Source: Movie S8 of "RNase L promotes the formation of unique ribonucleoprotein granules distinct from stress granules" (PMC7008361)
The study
The authors put double-stranded RNA, poly(I·C), into human cells by lipofection to trigger antiviral responses. They study how the endoribonuclease RNase L and the kinase PKR affect cytoplasmic RNA-protein granules, using live imaging and knockout lines.

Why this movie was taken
It follows many individual living cells after poly(I·C) transfection. The cells are A549 (human lung carcinoma) stably expressing mRuby-2–PABPC1 (red), a fluorescent poly(A)-binding protein used to follow RNA-protein granules. They are most likely RNase L knockout; the file does not state the genotype, and the matching RNase L/GADD34 double knockout (Movie S9) cannot be excluded. Single panel, live-cell spinning-disk confocal. White numbers in the first frame label individual cells. The printed clock runs from 00:30 to 13:30, read as hours:minutes and presumably counted from transfection; 79 frames, about 10 min apart. No scale bar is visible in the frames supplied.

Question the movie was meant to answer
Does the distribution of PABPC1 within individual cells change over time after poly(I·C), and if so in which cells, when, and for how long?

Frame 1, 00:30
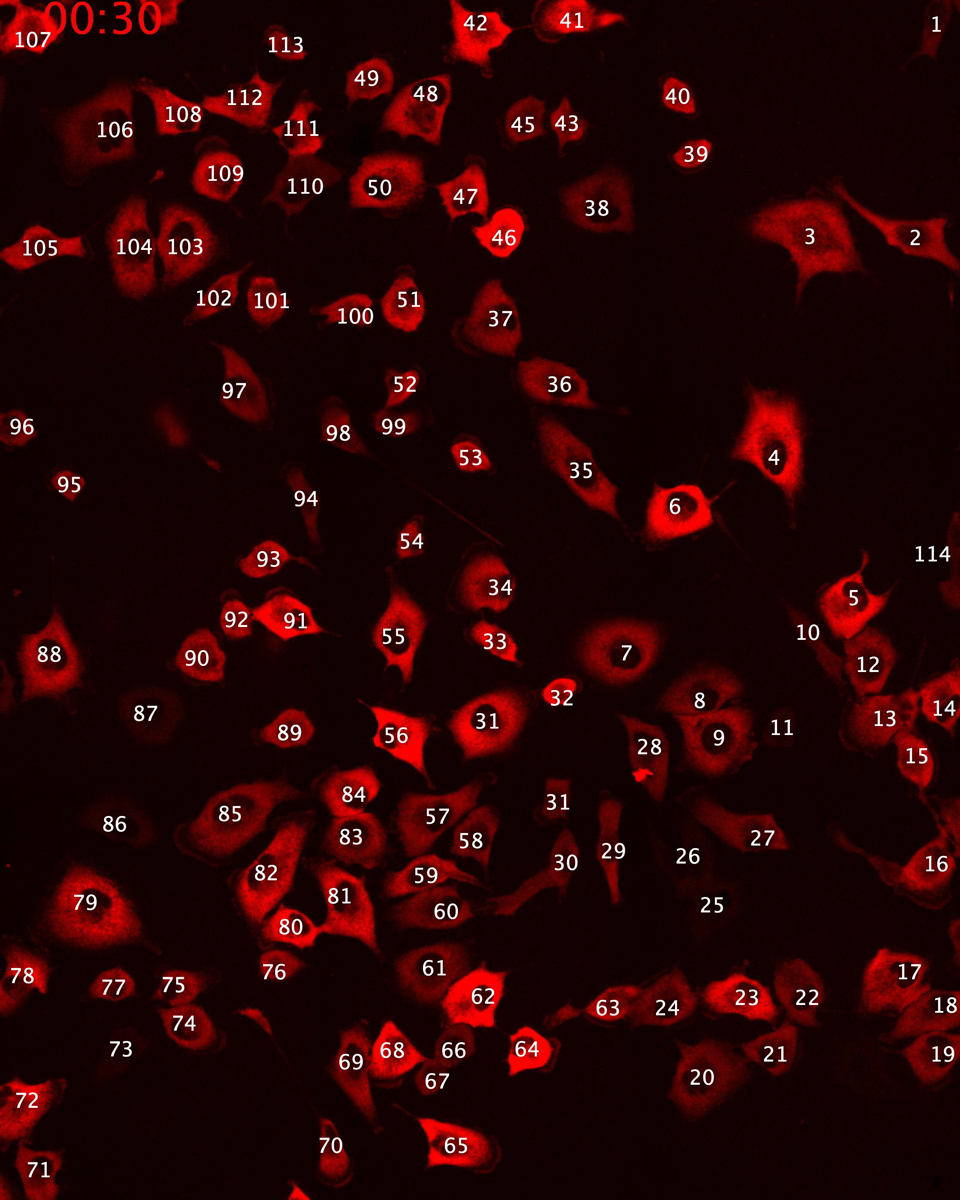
These A549 cells carry mRuby-2–PABPC1, which binds the poly(A) tails of mRNA and so reports where the cytoplasmic mRNA-protein pool sits. In a translating cell, PABPC1 rides on mRNAs engaged with ribosomes and spreads through the cytoplasm. Transfected poly(I·C) imitates viral double-stranded RNA. From other work, it activates PKR, which phosphorylates eIF2α and blocks initiation; ribosomes run off, and the exposed mRNAs condense with G3BP1 and PABPC1 into stress granules. GADD34, acting with PP1, can reverse that phosphorylation. In parallel, OAS enzymes make 2-5A to activate RNase L, which degrades most mRNA, limits stress granules, and lets PABPC1 move into the nucleus. If these cells lack RNase L, as is likely, the mRNA should persist and the PKR arm should dominate, so the test is whether each cell forms granules, when, and whether they last.

At 00:30 the cells look unstressed. PABPC1 is smooth through the cytoplasm and excluded from the nucleus, clearest in cells 4, 5 and 6, with no granules resolved. Brightness varies widely, from barely visible cell 87 to intense cells 6 and 46, probably reflecting reporter expression and cell thickness. Probably too little poly(I·C) has yet reached the cytosol to trigger PKR.

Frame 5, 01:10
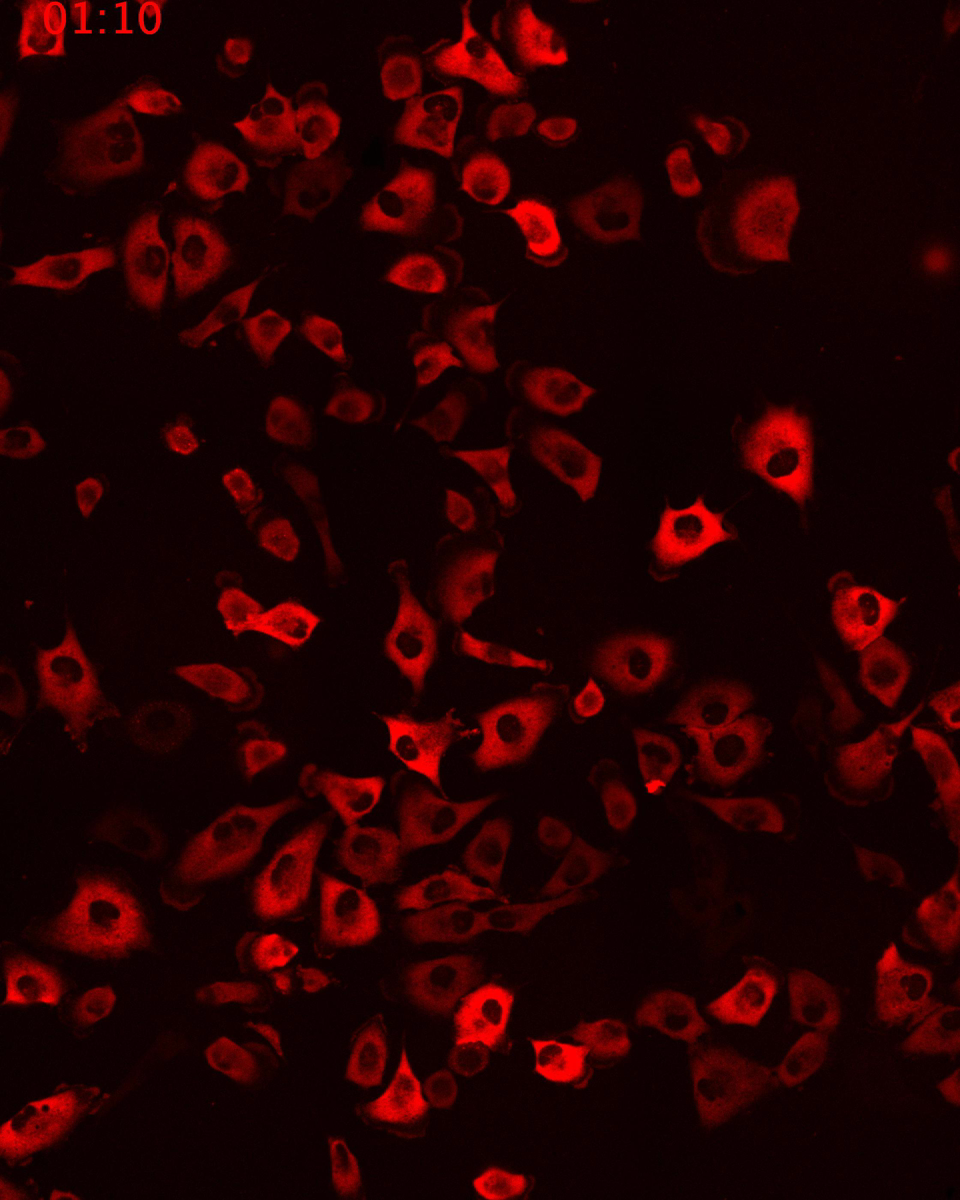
The first cells already enter the granule state in this interval, though most do not. Cell 93 carries fine PABPC1 puncta at 00:50, two small daughters of a division just above it are punctate by 01:10, and cells 87 and 66 pass from smooth at 01:00 to a scatter of fine puncta around a dark nucleus at 01:10. In these few, enough dsRNA has probably escaped the lipoplexes within about an hour to activate PKR and block initiation. Elsewhere PABPC1 stays smooth and low in the nucleus, as in cells 4, 6, 62 and 81, as expected if mRNAs are still dispersed and engaged in translation. The one compact bright patch, at the edge of cell 28, was already there at 00:30 and so is not an induced granule.

The cells are actively crawling, probably by actin-driven protrusion: cell 3 pulls in its processes and becomes a compact body with a broad, thin lamella, and cell 56 ruffles toward its neighbour. Cell 2 rounds up and leaves the focal plane, and cell 76 rounds, then appears as small lumpy bodies by 01:10. Division, blebbing or detachment could explain these two; neither shows a dsRNA effect.

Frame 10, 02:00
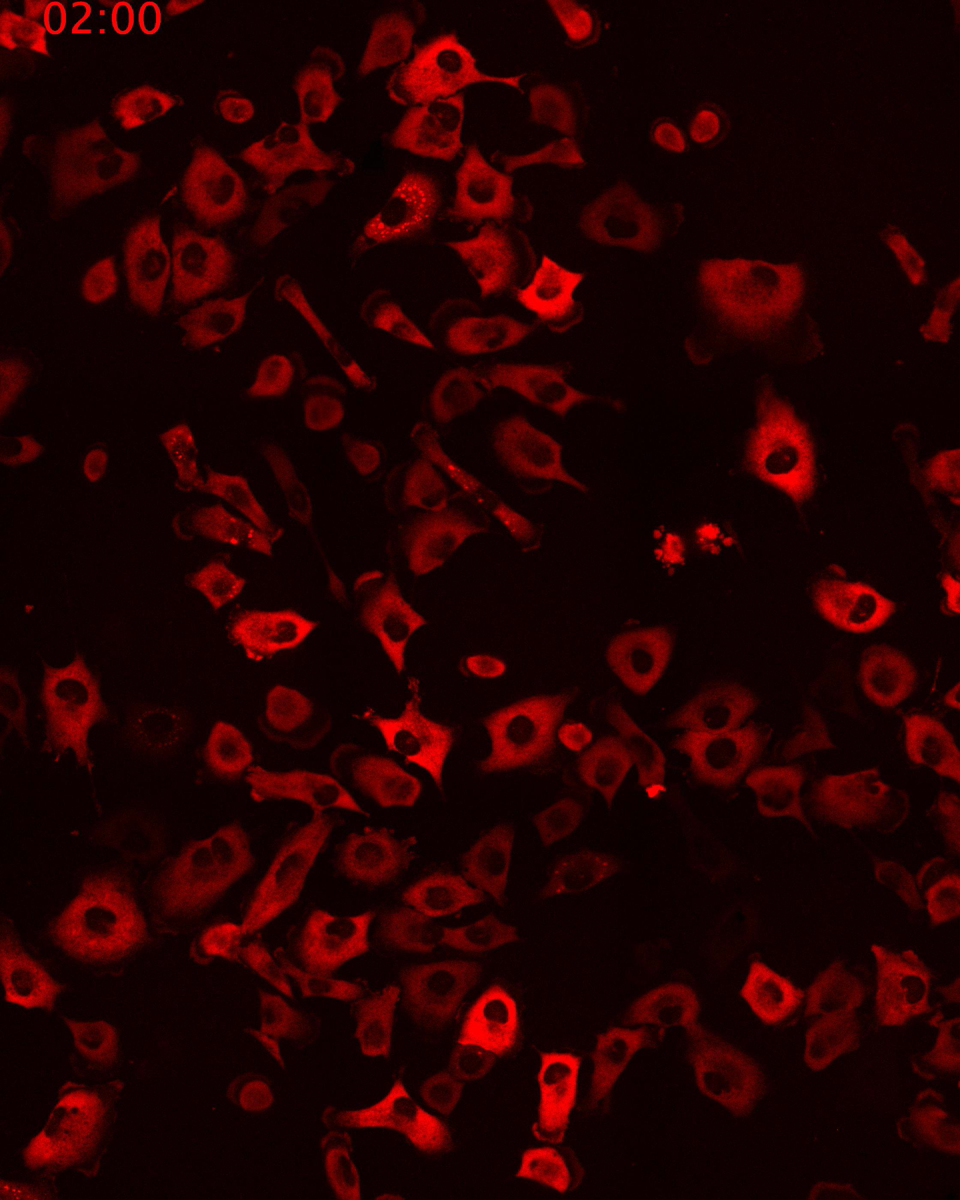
More cells now join the granule state, so dsRNA has probably reached PKR and blocked initiation in them, letting ribosome-free mRNAs condense with PABPC1. Triangular cell 53, in the central cluster, is smooth at 01:10, has puncta by 01:20 and keeps them as it stretches into a spindle. In the earlier responders to its left the puncta grow clearer over 01:20–01:40, and dim cell 87 gathers a distinct ring around its nucleus. The clearest onset is in cell 50 of the upper cluster, which is smooth at 01:40 but filled with many small granules by 01:50, and they persist at 02:00. Its nucleus stays dark, which fits stress granules without RNase L activation, although PABPC1 alone cannot identify the granule type.

Most neighbours remain smooth, so the response is cell-autonomous and asynchronous, probably reflecting when and how much poly(I·C) each cell releases into its cytosol.

Bright, smooth cell 6 retracts and rounds by 01:30, stays spherical, then becomes two similar lumpy bodies at 02:00. Division with cortical blebbing probably explains this, though apoptotic fragmentation is possible; those lumps are not counted as granules.

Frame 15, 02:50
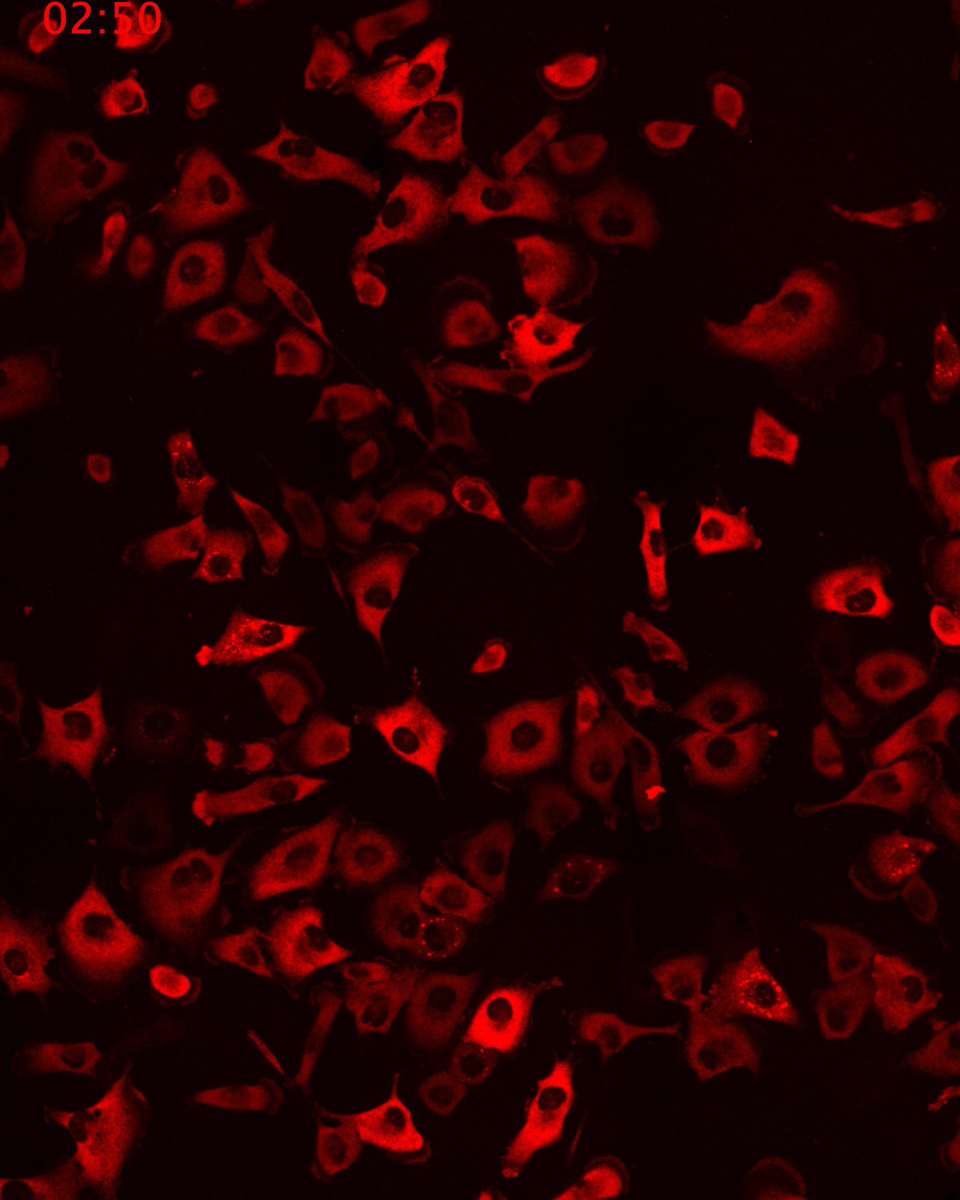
Stress granules are proving reversible: the clearest responder, in the upper cluster, keeps its granules through 02:10 but is nearly smooth by 02:20 and stays so, an episode of roughly 20–30 minutes. Its cytoplasm and dark nucleus remain in view, so PABPC1 has redispersed rather than left the focal plane or entered the nucleus. Probably GADD34–PP1 reversed eIF2α phosphorylation and let mRNAs re-enter translation; that leans toward the RNase L single knockout, though one cell cannot settle it.

Other cells are switching on. A cell in the lower right cluster fills with granules by 02:20 and still has them at 02:50, while a bright cell left of centre becomes granular around 02:30 and is already fading by 02:50. The spindle cell loses most of its puncta as it shortens.

The two lumpy bodies were dividing daughters, not apoptotic fragments: they respread, show nuclei, and stay joined by a thin bridge. A second cell below them rounds and yields two bodies likewise.

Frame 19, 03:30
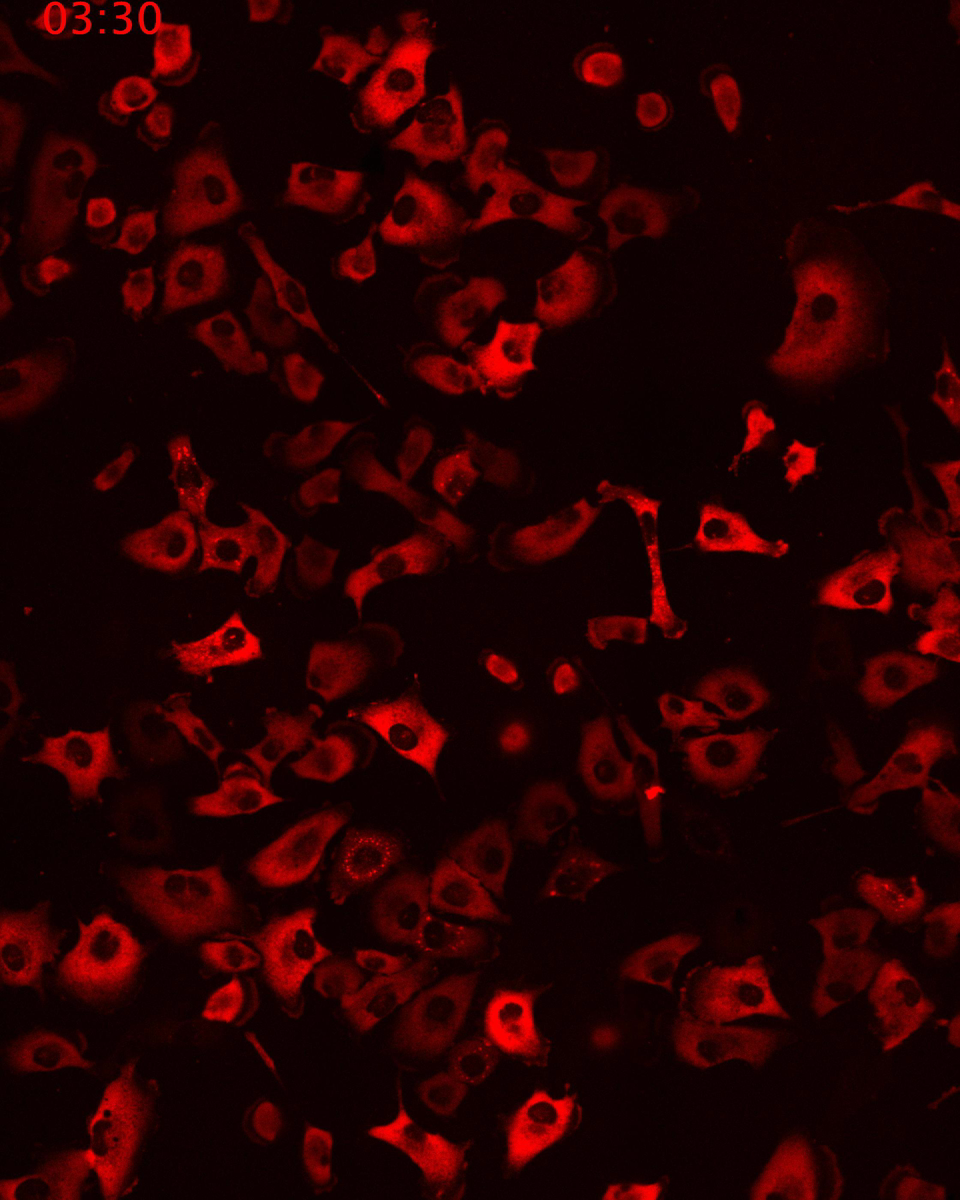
Cells are entering and leaving the granule state on their own schedules, so translation is probably being blocked and restored cell by cell. The bright granular cell in the lower right cluster keeps its puncta at 03:00, loses them over 03:10–03:20 and is nearly smooth by 03:30, with its nucleus still dark: a second clear dissolution, which supports reversal of eIF2α phosphorylation, perhaps by GADD34–PP1. A cell in the lower central cluster does the opposite: smooth at 02:50, it fills with granules around its nucleus by 03:20 and keeps them. A dim neighbour and a few others stay punctate for all 40 minutes, so episode length varies, possibly with dsRNA dose. Nuclei of granular cells remain dark, consistent with absent RNase L activity.

The division programme is still running in smooth cells: one right of centre rounds, becomes two bodies by 03:20 and respreads. A large, flat cell below centre contracts into a sphere by 03:30, probably entering mitosis.

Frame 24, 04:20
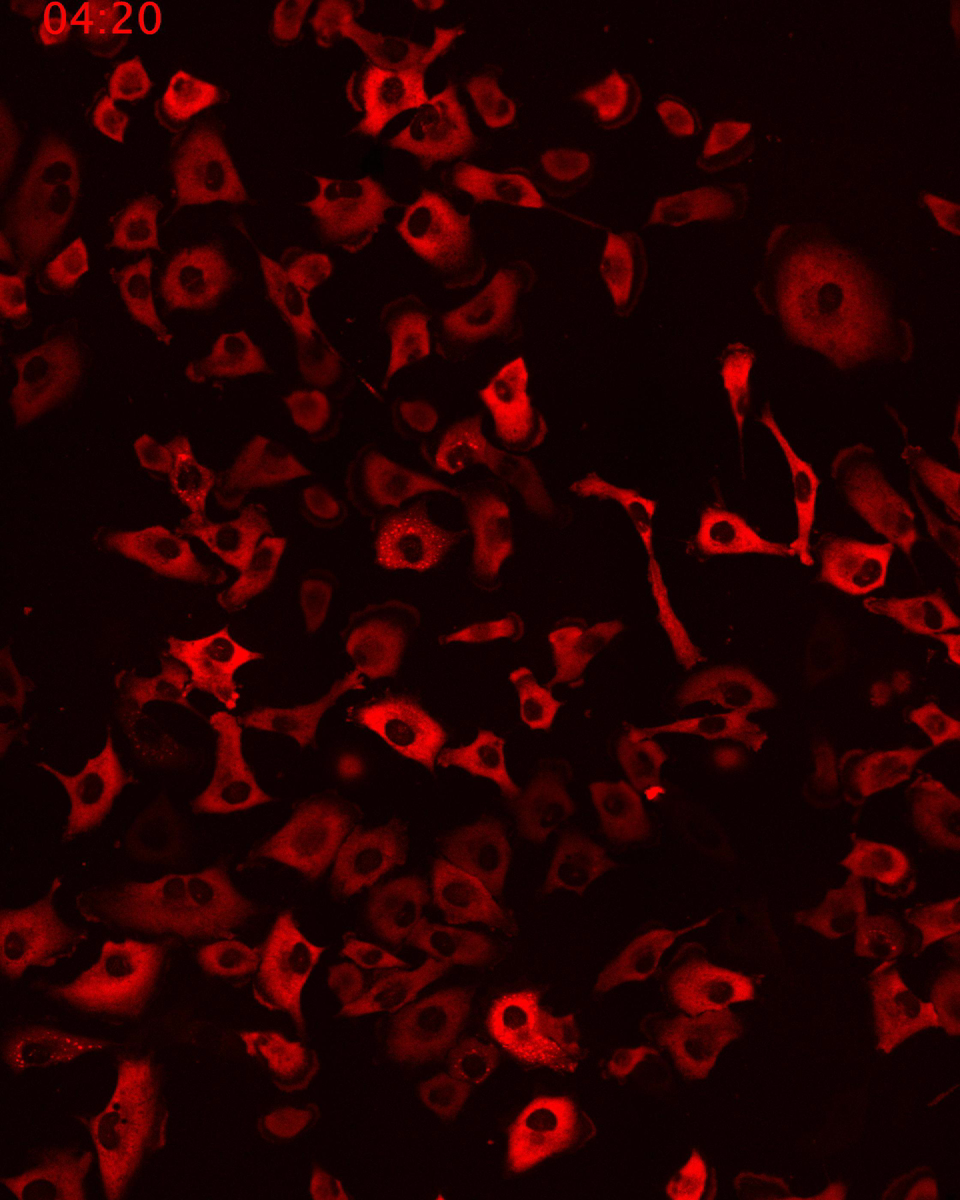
Translation is probably still being shut off and restored cell by cell, and onset is switch-like. A cell near the centre and very bright cell 62 in the lower central group are smooth until 04:10, then full of granules around dark nuclei at 04:20. Condensation within one 10-minute step suggests that, once PKR signalling passes a threshold, freed mRNA rapidly nucleates granules with PABPC1. An elongated cell at the lower left switched on by 04:00, and a lower-right cell by 03:40; both stay granular.

The block can also return. Dim cell 87, ringed with granules since 01:10, had become nearly smooth by 03:10–03:30, but fine puncta reappear by 03:50 and then sharpen. Residual dsRNA has probably pushed PKR activity back above the phosphatase.

Dissolution is slower: the cell with granules around its nucleus in the lower central cluster keeps them through 03:50, fades over 04:00–04:10 and is nearly smooth by 04:20, an episode of roughly an hour. Its dim punctate neighbour also clears, as GADD34–PP1 feedback would predict. Small cell 66 below them and one left of centre remain punctate.

The sphere below centre becomes two bodies by 03:40 and respreads, supporting mitosis.

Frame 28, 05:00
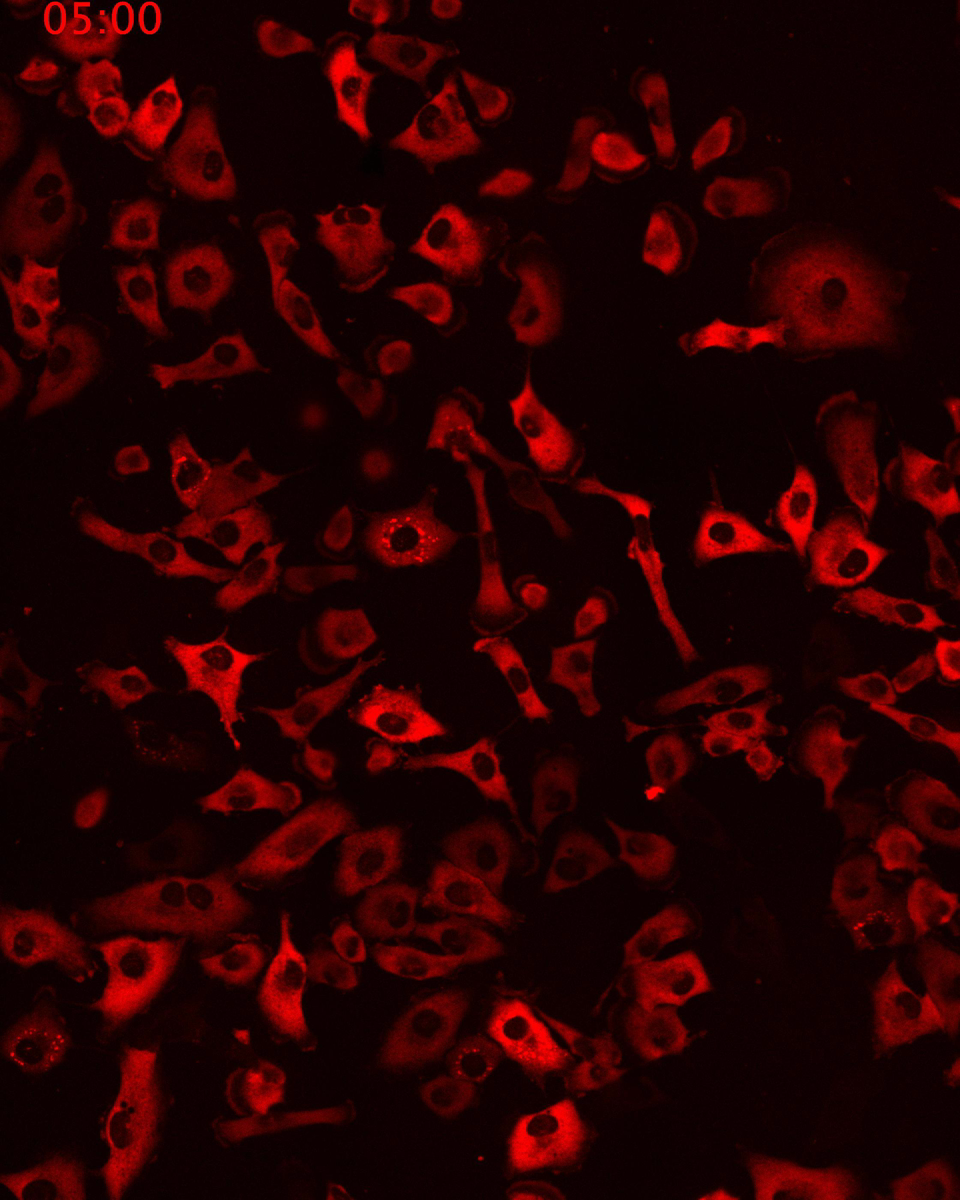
Within a persisting stress response, granules are now maturing. The cell near the centre that switched on at 04:20 starts with many fine puncta scattered through its cytoplasm; by 04:40–05:00 it holds fewer, larger ones gathered around a dark nucleus. Small condensates have probably fused, perhaps after dynein carried them inward along microtubules, while translation stays blocked. Selective dissolution of the smallest could contribute.

The very bright cell in the lower central group, which switched on in the same step, instead fades and is nearly smooth by 05:00, an episode of roughly 30–40 minutes. Similar onset with different duration suggests that PKR activity and GADD34–PP1 feedback are balanced differently in each cell. The lower-left cell stays granular as it rounds up, and the small cell below the lower central group and the one left of centre also persist. A lower-right cell becomes more distinctly punctate by 05:00.

Most cells remain smooth, and some still round up, as for mitosis. No granular cell shows PABPC1 moving into its nucleus, so RNase L activity still looks absent.

